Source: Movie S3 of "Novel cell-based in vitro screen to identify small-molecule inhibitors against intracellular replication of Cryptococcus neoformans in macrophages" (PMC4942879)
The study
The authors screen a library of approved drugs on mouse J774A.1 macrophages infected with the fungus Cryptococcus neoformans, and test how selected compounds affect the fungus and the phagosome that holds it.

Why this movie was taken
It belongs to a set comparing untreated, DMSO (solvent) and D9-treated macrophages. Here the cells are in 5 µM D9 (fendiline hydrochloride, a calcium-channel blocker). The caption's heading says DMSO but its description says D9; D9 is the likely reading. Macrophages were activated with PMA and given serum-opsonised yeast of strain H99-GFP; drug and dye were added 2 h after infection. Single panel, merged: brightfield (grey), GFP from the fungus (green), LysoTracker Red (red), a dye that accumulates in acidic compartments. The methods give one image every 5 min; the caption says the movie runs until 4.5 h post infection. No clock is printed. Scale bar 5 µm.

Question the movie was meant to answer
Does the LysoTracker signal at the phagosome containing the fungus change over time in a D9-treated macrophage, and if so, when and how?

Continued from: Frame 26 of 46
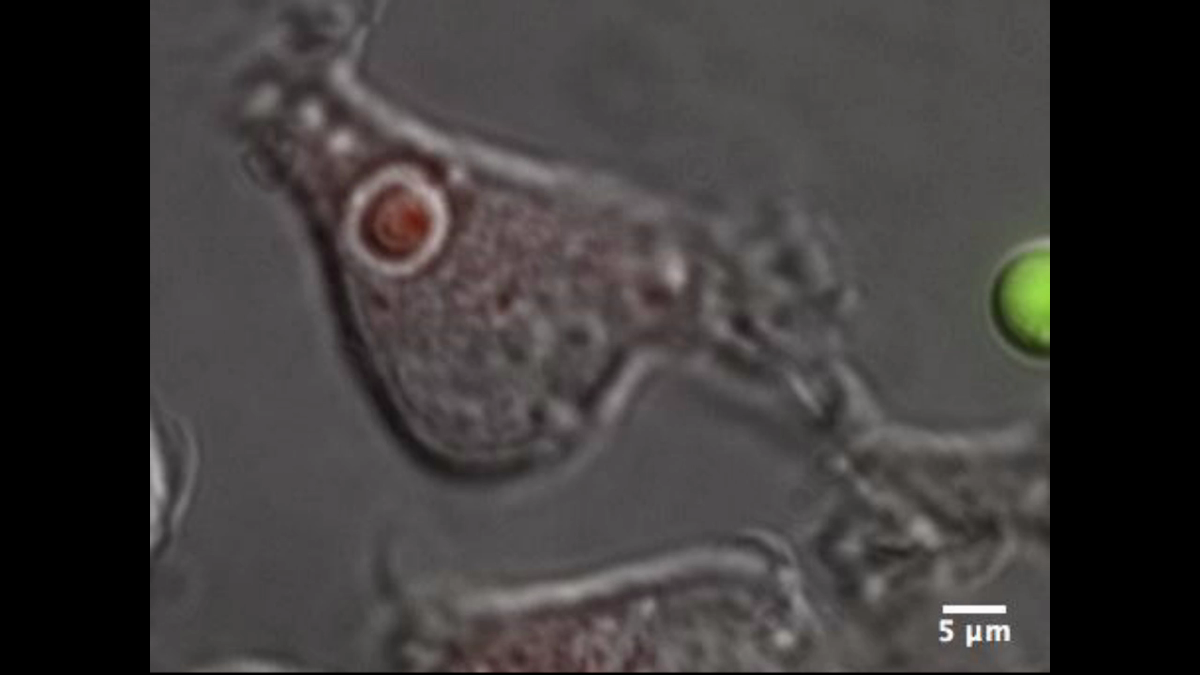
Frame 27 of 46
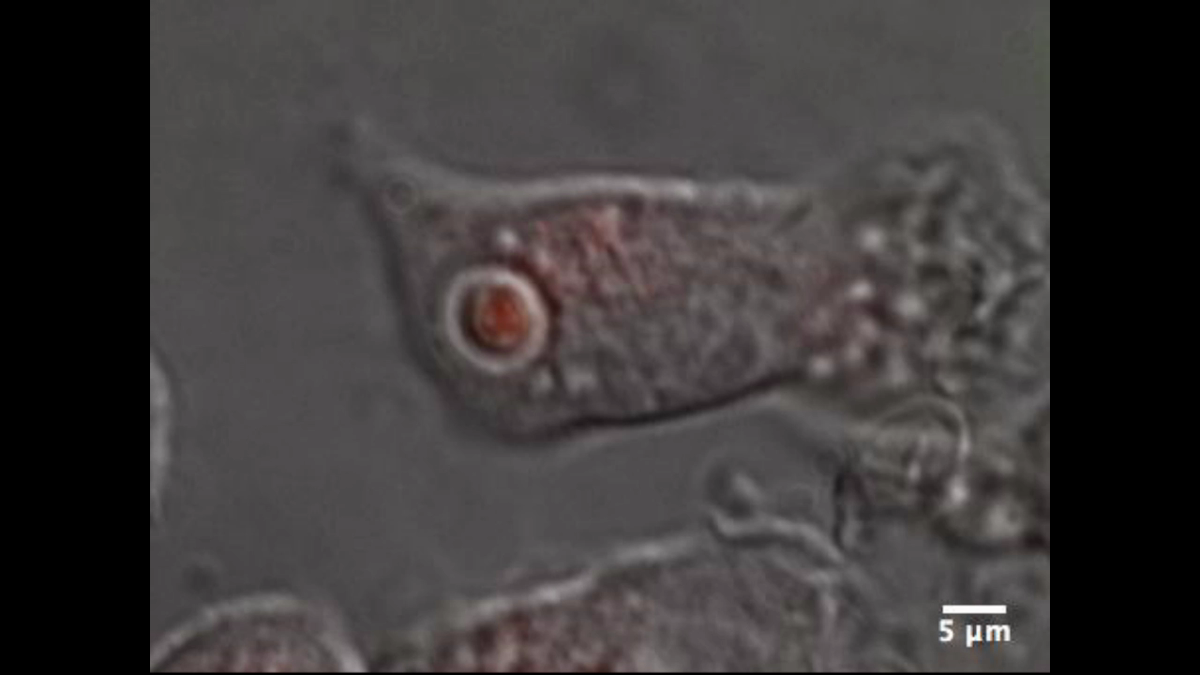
The macrophage moves forward as a whole: its former neck collapses to a thin tail while the opposite protrusion becomes a broad, heavily ruffled front against the neighbouring macrophage. The bulging cell body straightens into a band between them, probably through actomyosin contraction at the rear and actin assembly ahead. The yeast-bearing end, once an active ruffling pole, is now the trailing end.

The phagosome is carried about 11 µm in five minutes, a fast shift that fits whole-cell movement better than transport inside it. Refractile vesicles now cluster at the base of the new front, again consistent with macropinocytosis, with LysoTracker between some of them.

Nearer the phagosome, LysoTracker gathers into a brighter, streaked patch on its front-facing side, perhaps acidic vesicles aligned by cell stretching or along microtubules. It reaches the rim on that side only, so this may be renewed crowding, but earlier clusters dispersed and no ring forms. The yeast body remains dye-dominated, round and unbudded. Its dye now peaks more sharply in the middle of the body while the yeast's outline keeps its size, which could be an internal fungal compartment or a change of focus.

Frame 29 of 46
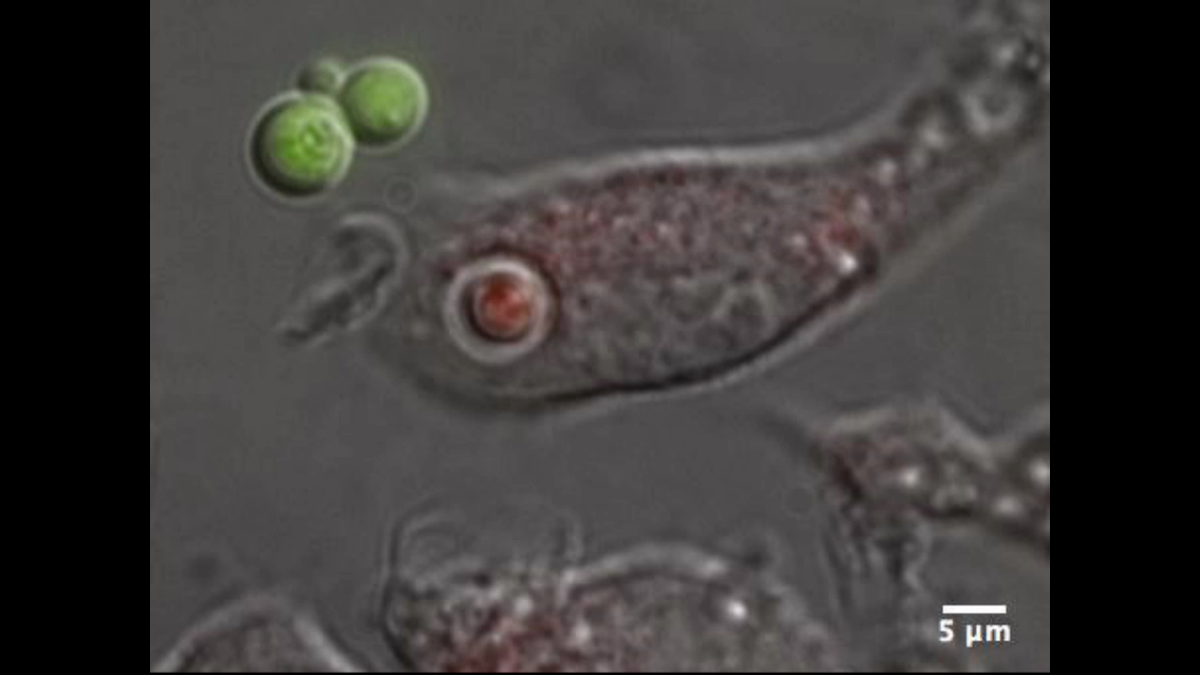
The macrophage stops advancing: its phagosome ends these ten minutes only about 1 µm from where it began. Its broad ruffled front separates from the neighbour and draws out into a long, narrow process packed with refractile vesicles, perhaps by actomyosin contraction after contact. The trailing edge thins, then a folded ruffle appears there in the last five minutes, so actin assembly has probably restarted beside the phagosome.

The LysoTracker patch near the phagosome breaks up within five minutes. Labelled vesicles spread along one flank and cluster at the base of the long process, with only patchy label at the phagosome rim. This was again transient crowding, with no ring. The engulfed yeast stays dye-dominated, round and unbudded.

Outside, two large, strongly GFP-positive yeasts and a smaller, dimmer body drift in. The small one may be a bud, but neither its growth nor capture by the nearby ruffle is visible.

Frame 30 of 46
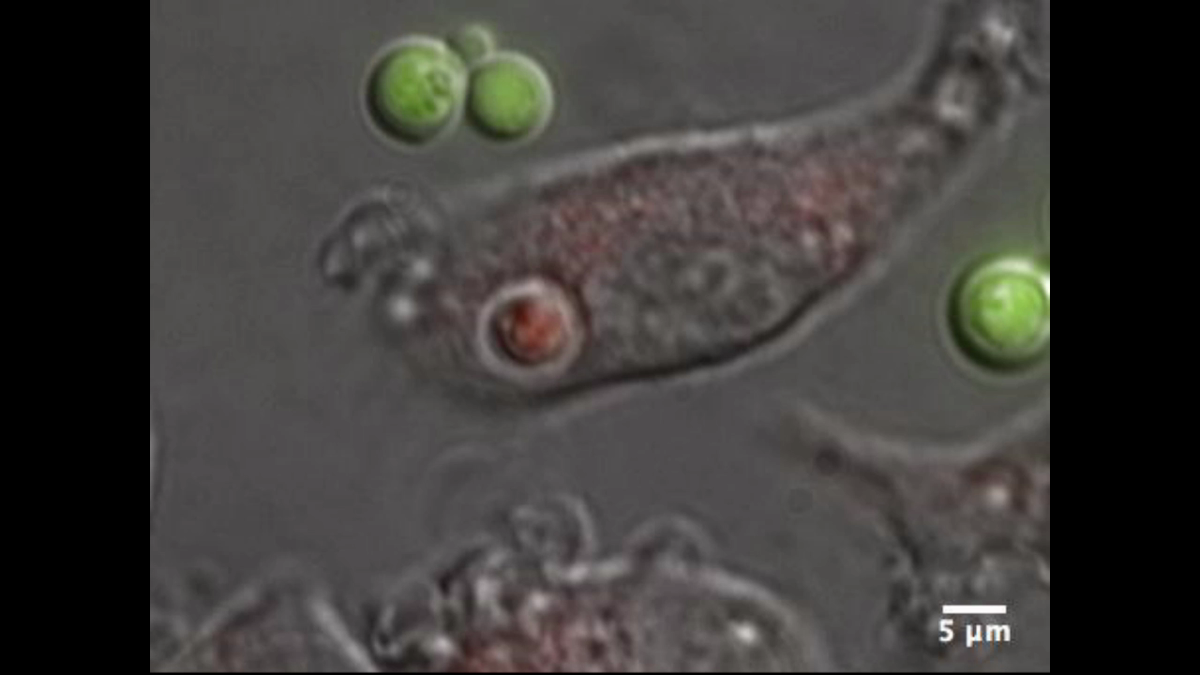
The macrophage builds up the ruffle beside the phagosome, folding the thin sheet of five minutes ago into a compact, lobed knob, probably by renewed actin assembly. Two bright refractile vesicles now lie at its base. They carry no obvious LysoTracker, again fitting fresh, unacidified macropinosomes, although closure is not seen.

The phagosome shifts about 3 µm inward, away from the ruffle, while much of the cell outline holds its place, so local cytoplasmic flow or transport is a likelier cause than whole-cell migration. Acidic vesicles remain along the opposite flank, with only patchy label near the rim and no ring. The engulfed yeast stays dye-dominated, round and unbudded, with no clear change in the width of its label.

The outside yeasts move about 10 µm and rotate together without changing their spacing, so they are probably physically attached. The small GFP-positive member could therefore be a bud or an adherent cell. The ruffle has not captured them. Another strongly GFP-positive yeast appears near the far end of the long process.

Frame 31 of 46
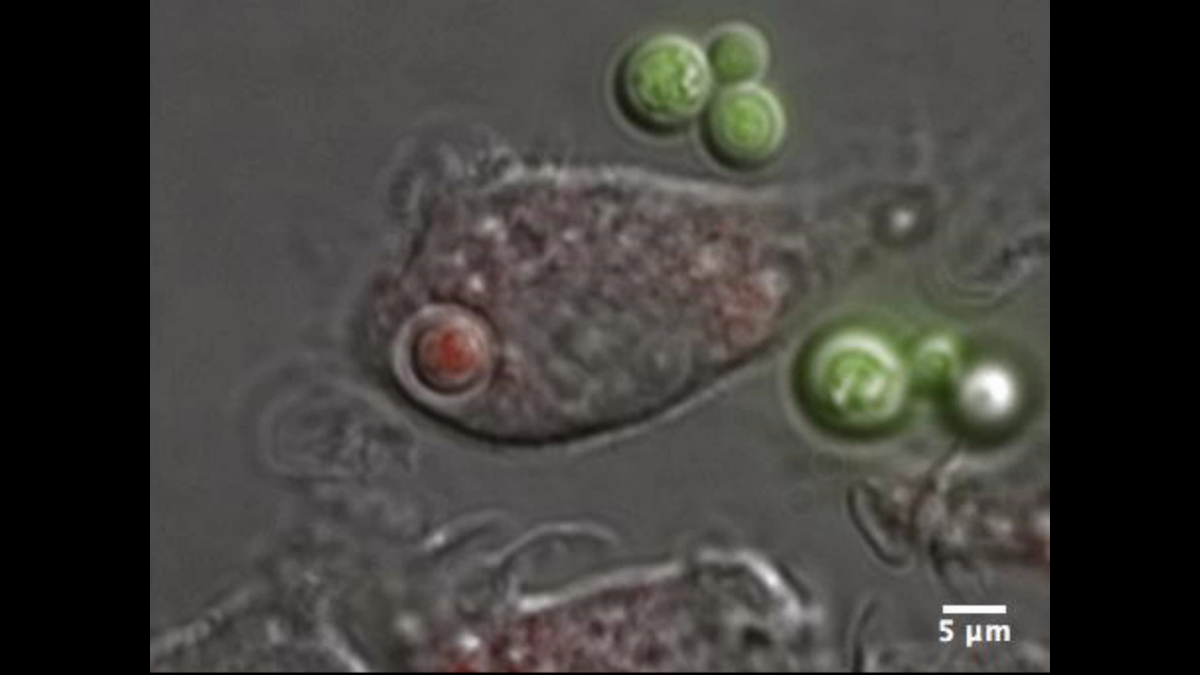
The macrophage pulls in its long process and rounds into a shorter, blunt-ended body, so the extension drawn out over the previous ten minutes was not maintained. Loss of adhesion with actomyosin contraction is the likely cause. A faint strand and one refractile vesicle remain beyond the blunt end, perhaps in a thin remnant outside the focal plane. The compact ruffle beside the phagosome is gone, and low folds now line the adjoining edge.

The phagosome moves about 7 µm, reversing its inward shift and ending against the cell margin, probably carried by cytoplasmic flow as the cell contracts. Acidic vesicles gather at the blunt end and in patches on the phagosome's inward side, but no ring forms. The engulfed yeast stays dye-dominated, round and unbudded. Its slightly stronger label could reflect focus.

The attached outside yeasts drift and rotate again, uncaptured. Their small member looks nearly twice as wide, too fast for budding growth, so it was probably partly hidden or out of focus before. A second group of yeasts, one large and strongly GFP-positive with a small partner, now lies close to the blunt end without being engulfed.

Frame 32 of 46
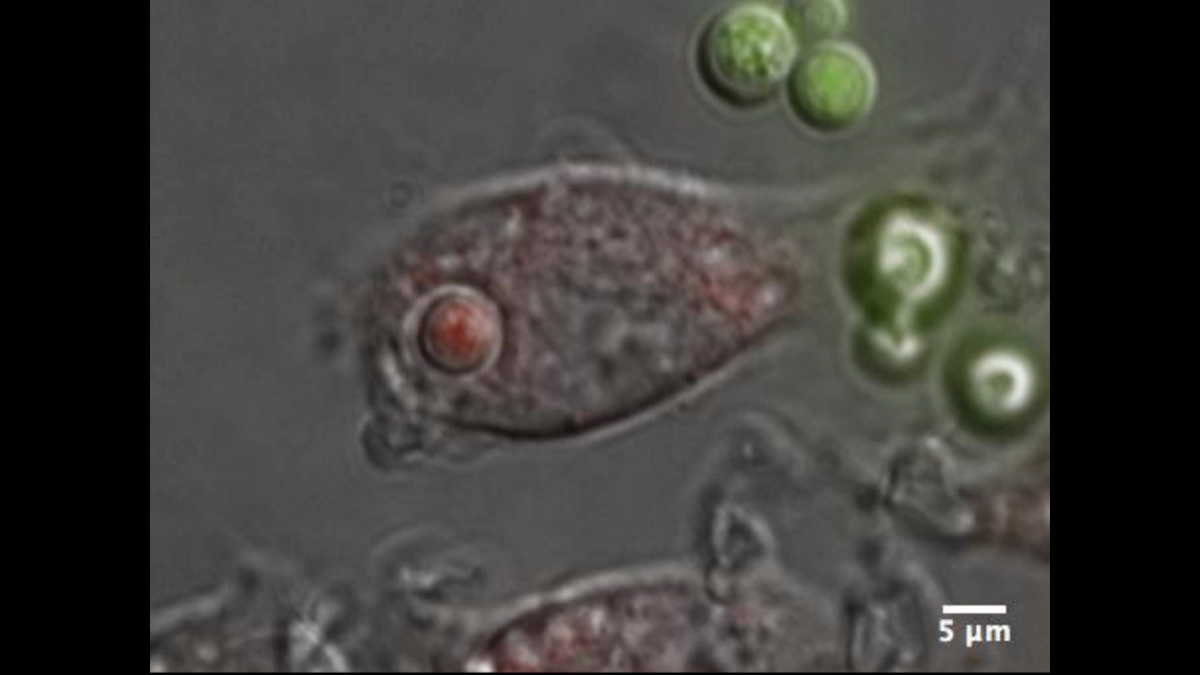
The macrophage re-forms a polarised, tapered shape: its blunt end narrows, and faint membrane strands fan out from it toward the neighbouring macrophage. A thin adherent sheet may have survived the contraction outside the focal plane, so the process was perhaps not fully withdrawn as I suggested earlier. At the opposite end, the low folds smooth out while a compact ruffle with a refractile vesicle forms beside the phagosome, probably by local actin assembly.

The phagosome moves only about 2 µm inward. Acidic vesicles stay concentrated in the tapered tip, with small LysoTracker patches near the phagosome but no ring. The engulfed yeast remains dye-dominated and unbudded. Its body looks larger as its pale rim thins, without the whole structure widening, so focus is likelier than swelling.

Outside, a large GFP-positive yeast and its smaller partner swing around together, staying in contact as a mother and bud would, though adhesion is possible. A third yeast separates from them. The defocused pair overlaps the thin strands, but capture is not evident.

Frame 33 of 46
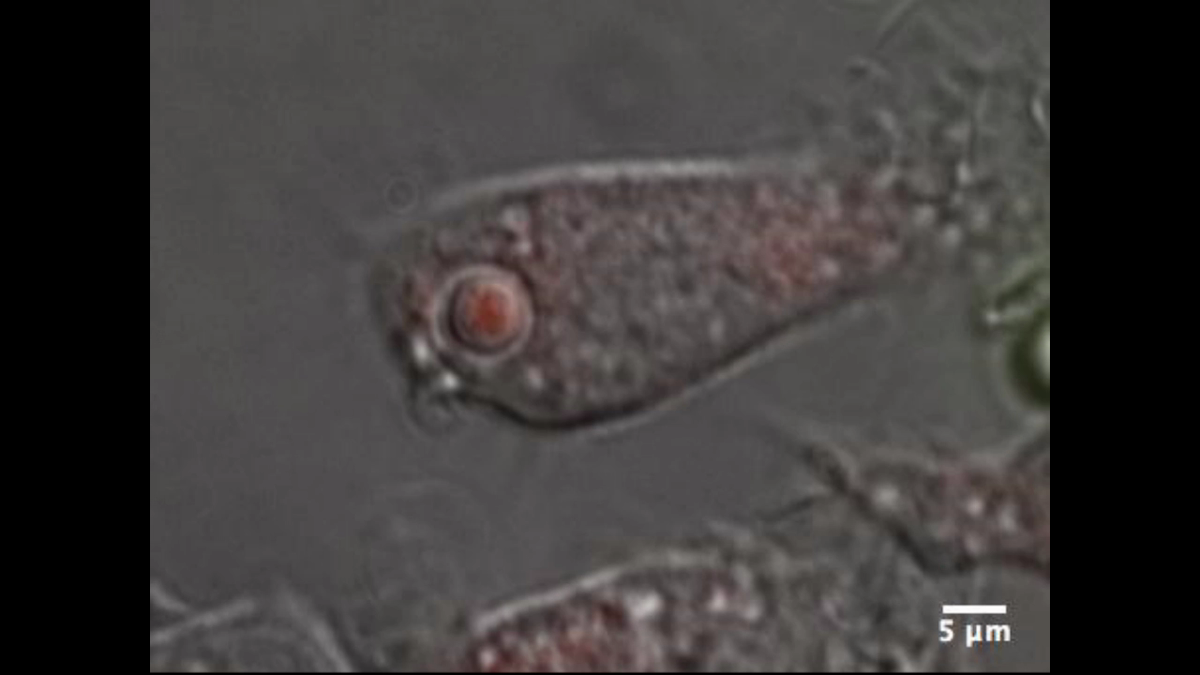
The macrophage re-extends toward its neighbour. Within five minutes its labelled cytoplasm advances about 9 µm into the zone where only faint strands lay before. A broad, textured sheet studded with refractile vesicles now continues from the tip, which supports a thin adherent sheet having survived the earlier contraction. Actin assembly probably refilled it, although part of the sheet could be the neighbour's overlapping edge. The vesicles beyond the tip show no clear LysoTracker, as expected of young macropinosomes. The ruffle beside the phagosome shrinks to a small knob with bright vesicles at its base.

Acidic vesicles move forward with the cytoplasm and spread along the extending end. The phagosome shifts only about 2.5 µm and stays at the rear, with small LysoTracker patches nearby but no ring. The yeast remains dye-dominated, round and unbudded. Its body no longer looks enlarged, confirming that the apparent growth was probably focus.

The GFP-positive yeasts mostly leave view, with one partly visible beyond the sheet and no capture evident.

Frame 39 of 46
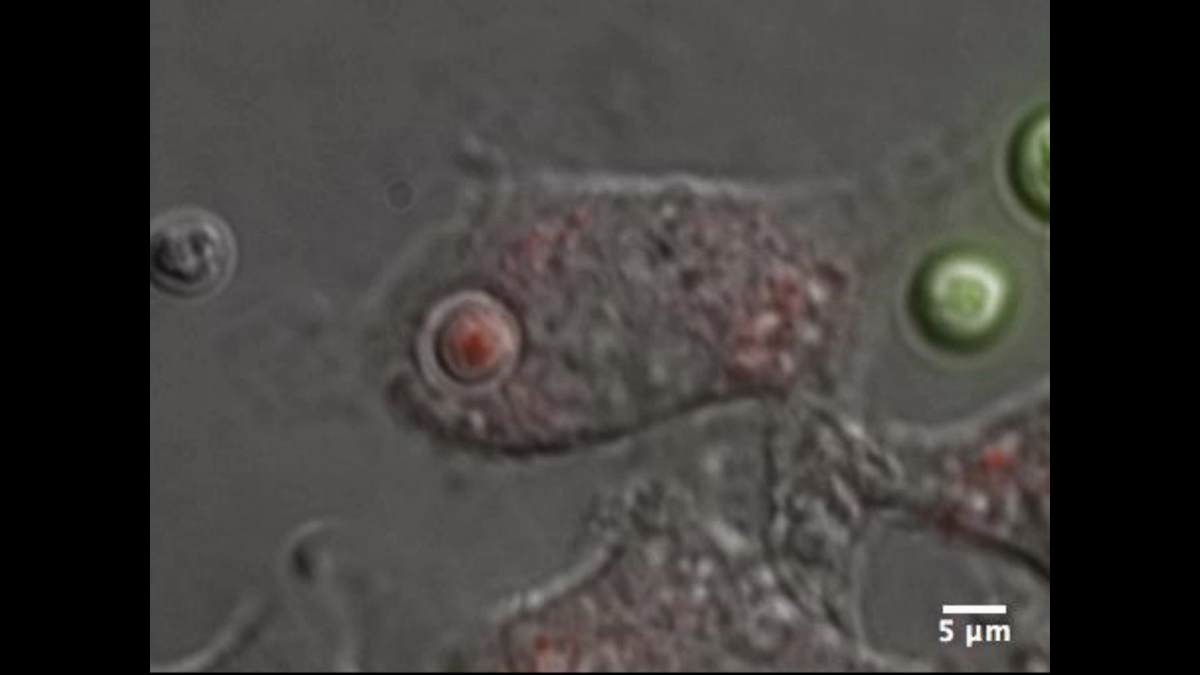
The macrophage extends again, then pulls back. For about 10 minutes its labelled cytoplasm fills a long process beside the neighbour, then the process shortens over the next 20 into a blunt end. Ruffling shifts to the flank and the yeast-bearing end before flattening into thin sheets, which fits redistributed actin assembly with contraction. A refractile vacuole between 2 and 3 µm wide appears in the retracting tip and is no longer distinct 10 minutes later; it is probably a macropinosome that shrank, broke up or left focus. A GFP-positive yeast comes up against that tip, then separates uncaptured, while neighbours' ruffles reach the cell's lower edge.

Acidic vesicles settle into a dense cluster at the blunt end and patches flanking the phagosome, leaving the probable nuclear region clear. No ring forms, and the yeast stays dye-dominated, round and unbudded, so the plateau holds for another 30 minutes.

A granular, yeast-sized body without GFP or LysoTracker appears outside. If it is a dead yeast, GFP loss need not require a phagosome, but dead yeast would not automatically bind the dye.

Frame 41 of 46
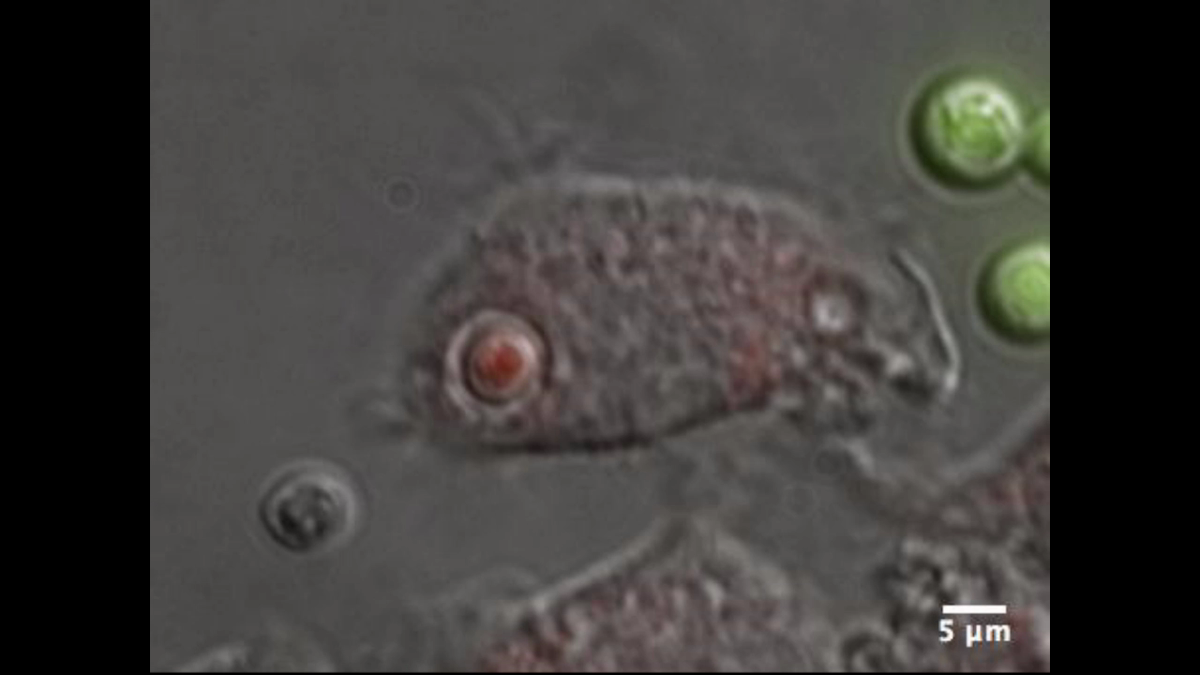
The macrophage restarts protrusion at its blunt end. In the last five minutes a folded sheet with a sharp, raised edge extends roughly 10 µm toward the GFP-positive yeasts outside, probably by new actin assembly, although part of it could belong to the neighbour whose ruffles lay there. It stops short of the yeasts and captures none. At the yeast-bearing end, a rounded fold appears and collapses within ten minutes. A refractile vacuole, seen at the tip after five minutes, lies at the sheet's base at ten; it is now about 2.5 µm wide and lacks clear LysoTracker. It is probably a new macropinosome, and its slight apparent growth could be fusion or focus.

Acidic vesicles leave the dense cluster at that end and spread through the upper cytoplasm, leaving one patch. Neighbouring cells' labelled spots also look weaker, so focus may contribute.

The phagosome shifts about 2.5 µm inward without a ring forming. Its yeast stays dye-dominated, round and unbudded, so the plateau holds. The unlabelled granular body drifts past uncaptured, still without LysoTracker.

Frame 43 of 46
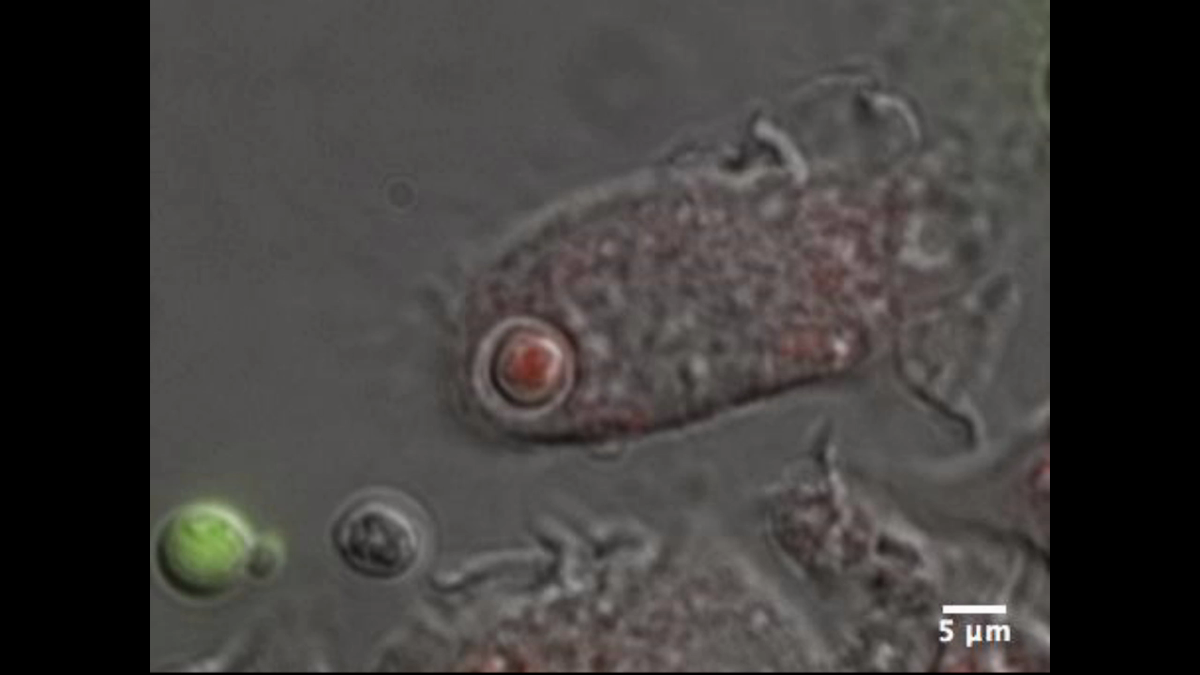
The macrophage turns its renewed protrusion into a broad ruffling front and begins to creep that way. The single raised sheet crumples within five minutes, then folds and thin sheets fan out around the whole end, probably through actin assembly at several sites. The rear margin follows by about 3 µm, consistent with contraction behind. The vacuole at the sheet's base is gone after five minutes, when smaller refractile vesicles line the ruffle base, but a round vacuole of about 3.5 µm lies inside the new front five minutes later. It could be a new macropinosome, a product of fusion, or the earlier one back in focus. One small vesicle borders a LysoTracker patch, a possible site of lysosome delivery, though fusion is unresolved.

The phagosome moves only about 2.5 µm, leaving it close against the advancing rear edge. LysoTracker patches lie beside it without forming a ring, and its yeast stays dye-dominated and unbudded.

Outside, a strongly GFP-positive yeast drifts in with a small, dim body attached, probably a bud, suggesting that some extracellular fungus can still grow.

